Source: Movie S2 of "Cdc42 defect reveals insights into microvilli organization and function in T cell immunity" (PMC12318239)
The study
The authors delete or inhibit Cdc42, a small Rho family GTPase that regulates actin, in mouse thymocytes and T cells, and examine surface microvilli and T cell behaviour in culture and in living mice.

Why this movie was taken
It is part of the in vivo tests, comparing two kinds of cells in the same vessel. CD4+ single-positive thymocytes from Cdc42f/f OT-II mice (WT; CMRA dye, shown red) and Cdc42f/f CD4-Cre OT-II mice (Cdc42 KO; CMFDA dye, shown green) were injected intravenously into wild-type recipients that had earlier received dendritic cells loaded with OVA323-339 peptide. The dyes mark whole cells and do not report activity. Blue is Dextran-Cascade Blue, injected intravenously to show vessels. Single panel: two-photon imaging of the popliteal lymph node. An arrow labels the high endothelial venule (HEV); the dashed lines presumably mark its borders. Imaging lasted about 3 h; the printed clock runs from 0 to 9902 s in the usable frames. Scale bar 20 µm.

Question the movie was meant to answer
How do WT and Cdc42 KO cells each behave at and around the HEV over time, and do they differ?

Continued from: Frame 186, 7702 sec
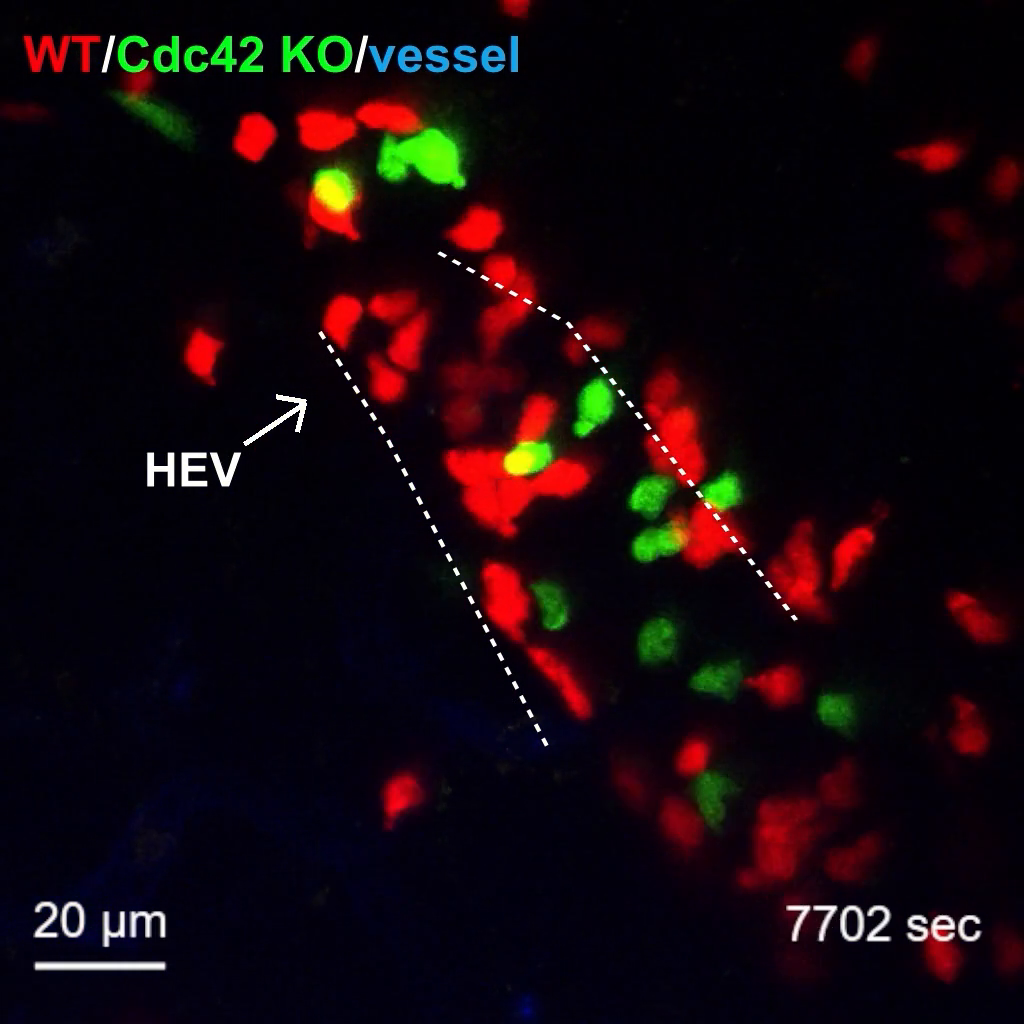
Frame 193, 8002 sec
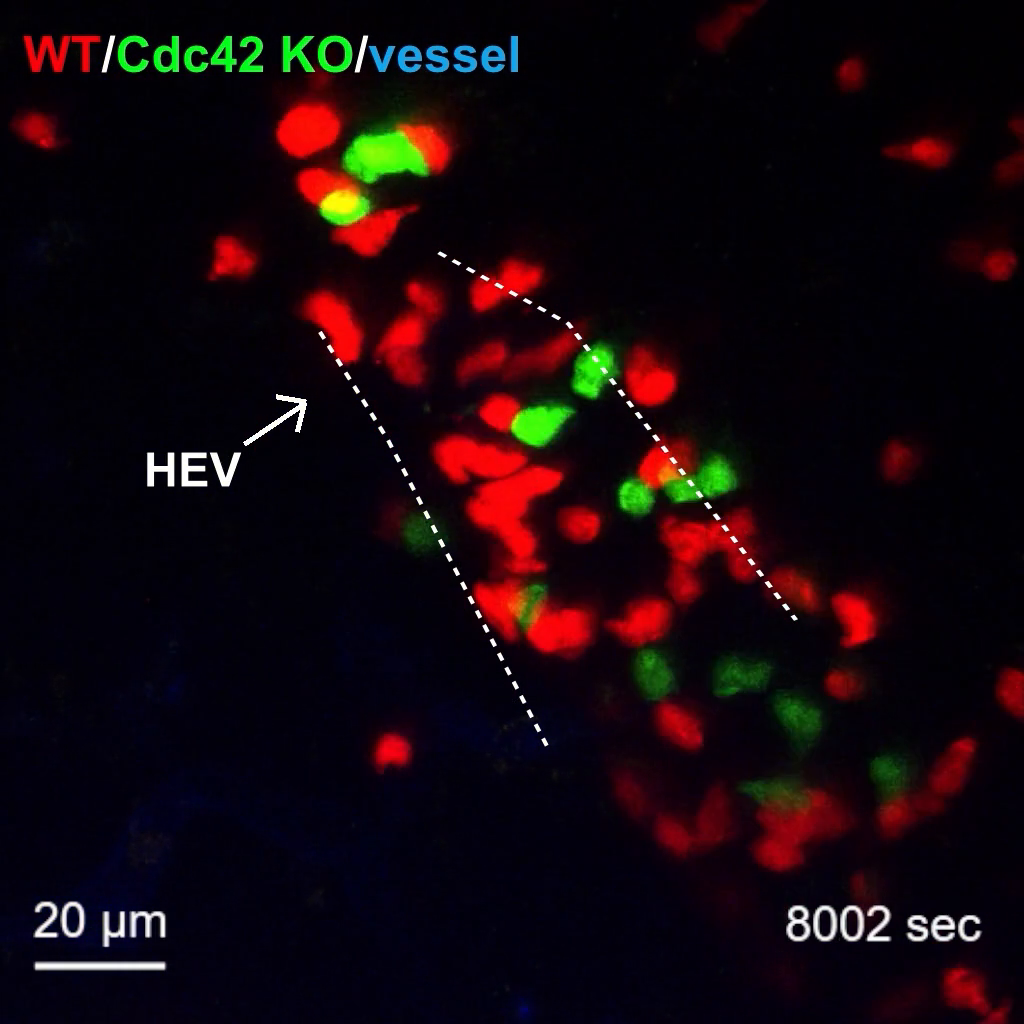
WT cells still make the longest moves, but this time they run back up or alongside the HEV. One leaves the right border's upper end and crawls about 17 µm (3 to 4 µm/min) toward the upper cell group, fastest after 7902 s, with a tapered tail, probably a uropod, pointing back at the HEV. The WT cell outside the left wall also moves about 16 µm, parallel to the vessel. The strip-like WT cell has compacted by 7902 s about 8 µm farther up, so any confinement was temporary and did not lead to visible exit.

Cdc42 KO cells are somewhat more mobile than before. The mid-HEV pair, long nearly stationary, shifts 5 to 6 µm up-vessel, and one separates from an overlapping WT cell. A lower KO cell crawls about 9 µm to the right border, and a dim one past the lower end elongates and moves about 10 µm. Their motility therefore seems intermittent, not lost. A dim KO signal brightens just outside the left border, where the neighbouring capillary meets the HEV, so it could be in that capillary, leaving the HEV, or changing depth.

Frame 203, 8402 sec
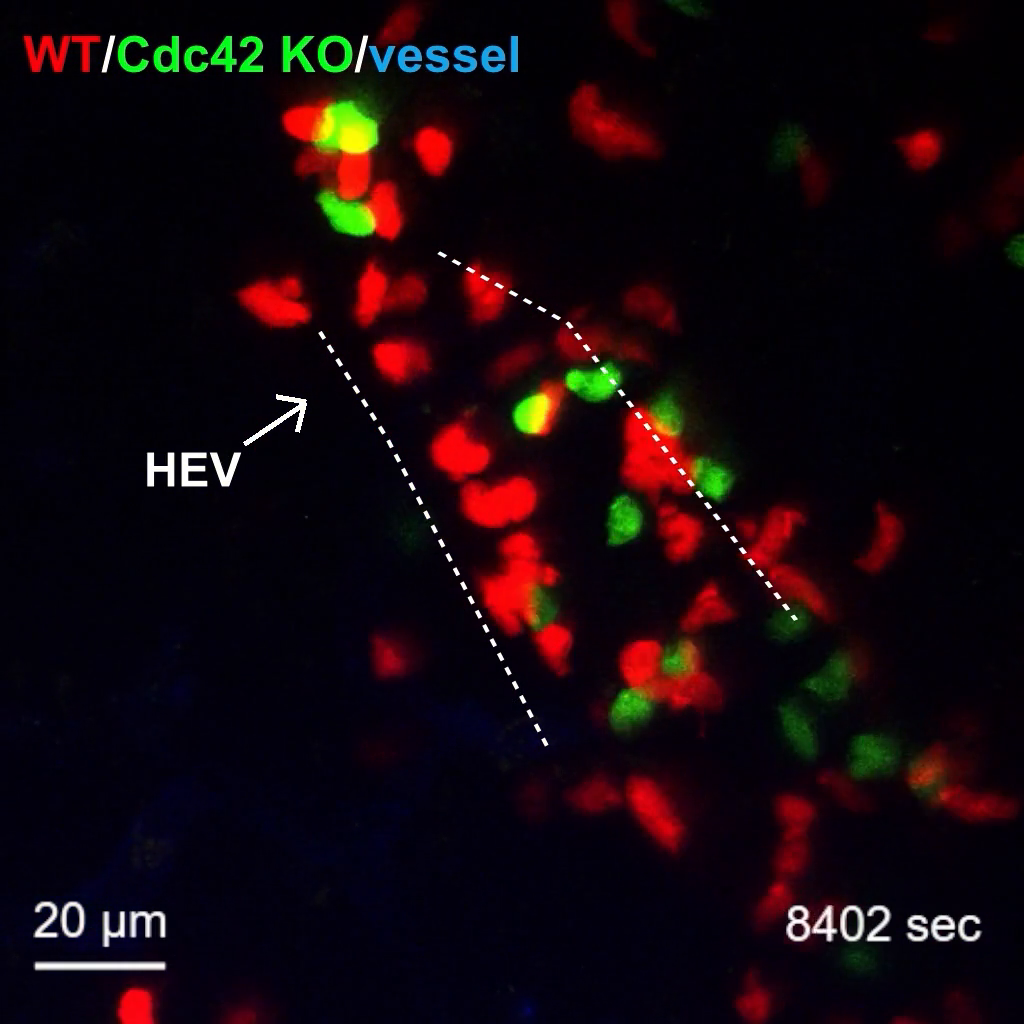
WT and Cdc42 KO cells that share a starting place behave differently just outside the left wall. A dim WT cell beside the dim KO cell there crawls about 20 µm downward (3 µm/min), tapering as it goes, while the KO cell stays put and fades, probably deeper. The WT path follows the capillary beside the HEV, so it may be crawling in or along that capillary and is weak evidence of exit. Another WT cell stretches across that border's upper end and shifts about 10 µm outward, a likely exit with depth unresolved. A WT cell also advances 15 to 18 µm toward the HEV from tissue beyond the right border.

The mid-HEV KO pair stalls again, moving only 1 to 2 µm while changing shape, which supports intermittent motility. Other KO cells do travel: one probably climbs about 11 µm along the right border's outer side, mostly before 8202 s, and one past the lower end seems to move about 13 µm outward. A dim KO cell appears at that border's lower end.

Thin KO streaks at 8202 s, and a large one at 8302 s, suggest KO cells are still arriving in the blood.

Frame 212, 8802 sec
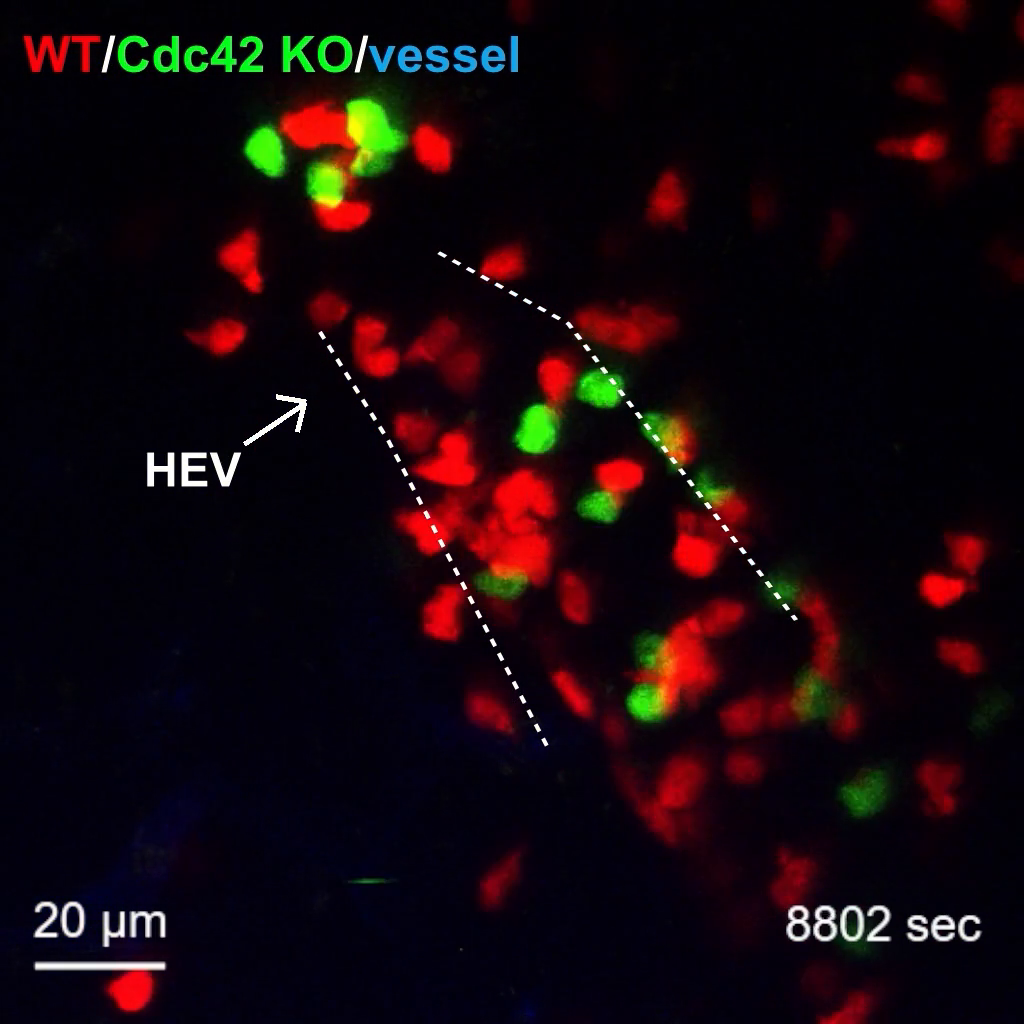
WT cells now shift toward the left wall of the HEV, and several lie on or beyond it. The right-wall WT cluster loosens, while the group opposite spreads until one cell straddles the left border by 8802 s. Another WT cell climbs about 16 µm along that border from its lower end (3 µm/min), and one outside it moves about 10 µm inward and up the wall, so traffic there still runs both ways. The WT cell I called a likely exit at the border's upper end was probably two cells, which separate by 8602 s and end 7 to 10 µm from where they began.

The mid-HEV Cdc42 KO pair remains within 1 to 3 µm of its place despite bending and rounding. A third KO cell deforms against a WT cell but gains only about 5 µm, while one in the left WT group crawls about 7 µm toward the wall, elongating.

A bright, round KO cell appears beside the upper group at 8702 s and stays, through fresh arrest or a depth change. Streaks of both genotypes show continued blood delivery.

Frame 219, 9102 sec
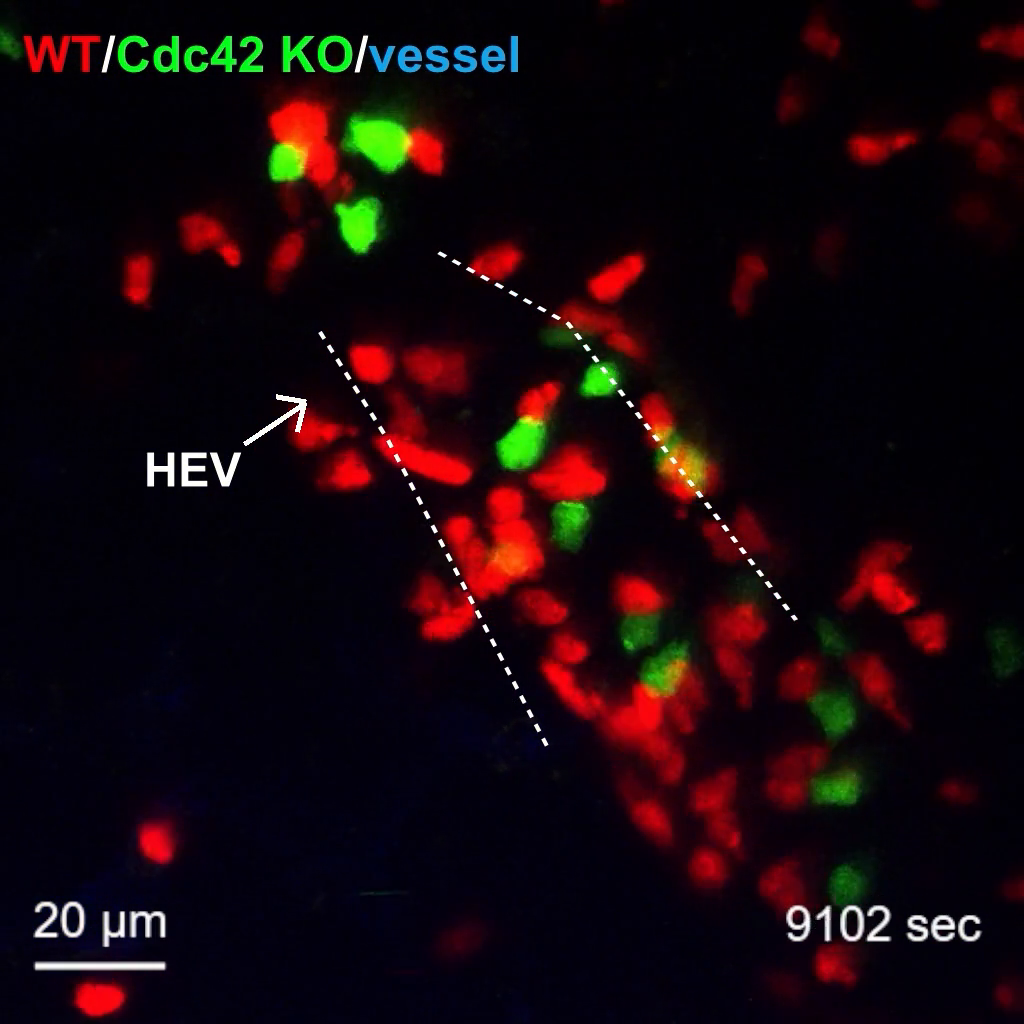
A WT cell now gives this movie's best candidate for an exit followed from start to finish. The cell straddling the left border at 8802 s appears continuous with one that crawls outward in each step, about 15 µm in 300 s (3 µm/min), ending some 8 µm beyond the line. Depth is unresolved, so passage over the wall remains possible. Just upstream, another WT cell stretches to about 13 µm with one end across the border, probably starting to squeeze through. A third appears outside by 9002 s and moves farther out. Traffic remains mixed: beyond the right border, a WT cell moves steadily about 14 µm toward the HEV.

Cdc42 KO cells inside reshape but shift only about 1 to 5 µm, so the contrast with WT persists during this exit-like episode. It is not absolute: one KO cell in the upper group separates from its WT neighbour and advances about 7 µm toward the HEV, almost all after 9002 s, again suggesting intermittent motility.

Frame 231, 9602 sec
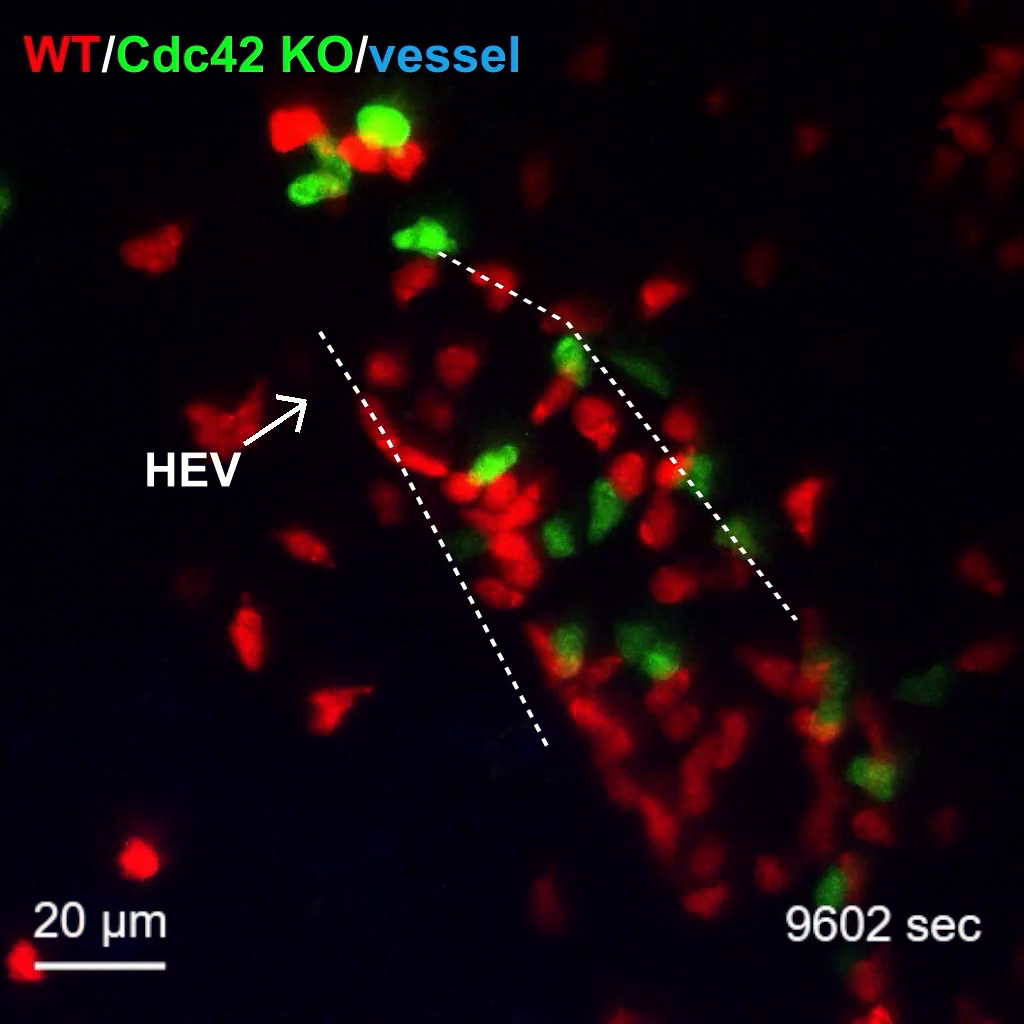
WT cells now disperse into the tissue beyond the left wall, the strongest evidence yet that cells leaving this HEV switch to interstitial migration. Three WT cells that lay about 4 to 7 µm outside that border at 9102 s crawl 20 to 29 µm in 500 s (2 to 4 µm/min), ending about 18 to 32 µm from it. One of them is continuous with the cell followed across the line. Their diverging paths, mostly off the mapped capillaries, and tapered or branched outlines favour independent migration over tissue drift, perhaps along stromal fibres. Their speed is below the 8.9 µm/min reported for T cells after HEV exit elsewhere [PMC9715433], partly because 100 s sampling hides turns. The stretched WT cell at the same wall stays across the border and thins to about 16 µm, probably a slow or stalled passage.

Cdc42 KO cells are more mobile than in my last note, but none joins this leftward exodus. One crawls about 13 µm inward from the right border after 9202 s, one from the upper group gains about 10 µm, and a dim one far outside the right border crawls about 13 µm toward the HEV. The mid-HEV pair shifts only 2 to 5 µm. A dim, elongated KO cell emerges outside the right border from 9402 s, a possible exit with depth unresolved. Two dim KO cells show in the upper HEV at 9202 s only, through brief stops or depth changes.

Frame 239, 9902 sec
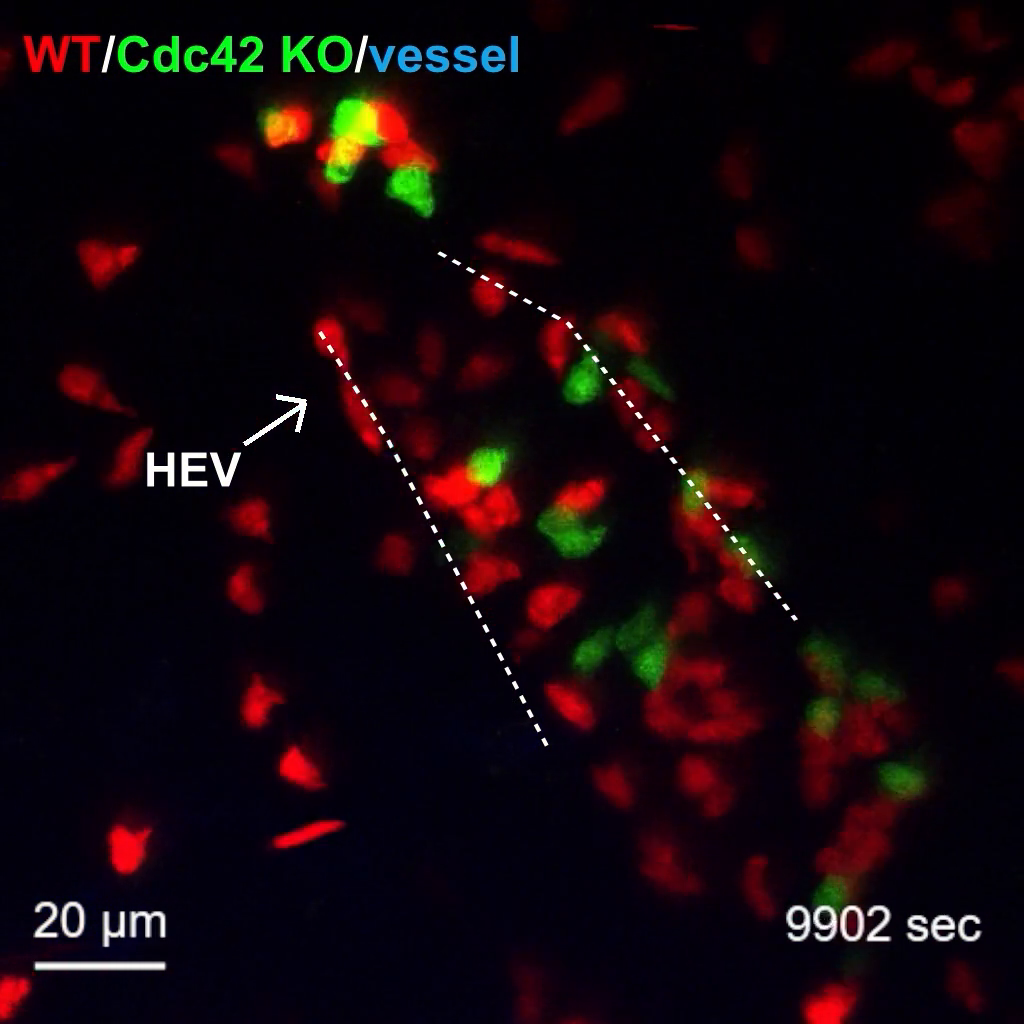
WT cells keep spreading beyond the left wall, while no whole Cdc42 KO cell joins them. The large WT signal there was probably overlapping cells; it separates, and the leading one appears to travel about 27 µm away from the HEV (5 µm/min), through tissue where the dextran never showed a vessel. Two others gain about 11 µm. A KO streak at 9802 s and a thicker WT streak at 9902 s lie on the capillary mapped earlier, so both genotypes still pass in blood there, and one round WT cell sits over its lower branch. The dispersing cells mostly lie off this network, which supports migration in tissue.

The WT cell I called a stalled passage was probably two cells in file: the signal slides about 12 µm up the wall and divides.

KO cells in mid-HEV still reshape but shift only about 1 to 5 µm. The upper one reverses, retreating about 8 µm. The dim one outside the right border keeps crawling toward the HEV, another 8 µm, so KO cells can sustain a course outside the vessel.

Overall, KO cells can arrive, adhere and crawl, but they are fewer and rarely make the long moves seen among WT cells. Why is not shown here: weaker attachment, slower passage through the wall and altered polarity would all fit.

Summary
An HEV admits blood lymphocytes to the lymph node. In earlier work, cells roll, arrest through chemokine-activated integrins, crawl, cross the endothelium, crawl in a perivascular channel and then enter the tissue [PMC9715433]. Here WT cells were in the HEV at 0 s, and several had effectively arrested by 700 s. Cdc42 KO cells passed in flow from 100 s, and the first retained one appeared at 1701 s. Both genotypes then crawled, mostly at 1 to 3 µm/min. WT cells crowded the right wall by 4301 s, and both genotypes kept accumulating, with streaks showing continued delivery. From 7102 s, individual WT cells moved away from the left wall; one followed across the line between 8802 and 9102 s kept going, and after 9102 s several dispersed at 2 to 5 µm/min, probably interstitially. About eight WT cells lay in that tissue at 9902 s. KO cells mostly reshaped within the HEV, with occasional longer crawls. Traffic at the borders ran both ways, and unresolved depth and fading dextran leave most exits inferred. Contact with dendritic cells was not visible.

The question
The movie answers partly. Both genotypes arrive, adhere, polarize and crawl, but fewer KO cells accumulate. Thin flow streaks were almost as common for KO as WT cells (about 15 against 19), yet at 9902 s roughly 17 KO cells and three times as many WT cells were present. This favours weaker KO capture or retention, with few streaks and input numbers unknown. Round KO cells also showed at the HEV in a single frame (1601, 2901, 4101, 6702, 7202, 7402, 9202 s), perhaps failed arrests, though depth changes could mimic this and later WT crowding hides any equivalents.

Inside the HEV, typical movement was similar until about 7000 s (median net 3.8 µm WT and 3.4 µm KO per 300 s after 4000 s), then 5.4 against 3.1 µm. The clearer difference is in long moves: over 8 µm in about one in five WT tracks but at most 3% of KO tracks. No KO cell lay in the left-hand tissue at 9902 s, but with KO cells a quarter of the total, chance alone could give that about one time in ten. About six KO cells lay outside the right border and past the lower end, so there is no absolute block. WT cells had a head start, dyes were not swapped, and this is one vessel. Microvilli cannot be judged.

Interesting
KO cells change shape without advancing, and at 7402 s one broadened while its tail stayed put. A general motility defect is unlikely: in the same study's Movie S3, KO thymocytes already in the node are reported to move faster than WT. Elsewhere, Cdc42-deficient single-positive thymocytes migrated poorly toward a CCR7 ligand in a transwell but adhered normally to fibronectin [PMC3063799]. The limit here may therefore lie at the vessel wall, in adhesion or in squeezing through. Confidence is moderate. Dye-swapped 3D tracking with F-actin and wall markers could test this.

A mixed cluster persists just upstream of the HEV from 4801 to 9902 s, although members reverse and leave. It may mark local chemokine or ICAM-1 enrichment, a flow bottleneck or a perivascular dendritic cell. The cluster is clear, its cause uncertain. Labelling these components and repeating without OVA peptide would help.

WT cells crowded the wall long before many dispersed leftward, and many ran along it in both directions. Elsewhere, T cells spend about 20 min in the perivascular channel and leave through few sites [PMC9715433], which would fit. Later arrivals, focus changes or the capillary beside the HEV could contribute: one WT cell climbed about 27 µm along it toward the HEV from 6902 s. Confidence is low to moderate. Endothelial and stromal-sheath labels with photoconverted cohorts could measure dwell time at each layer.

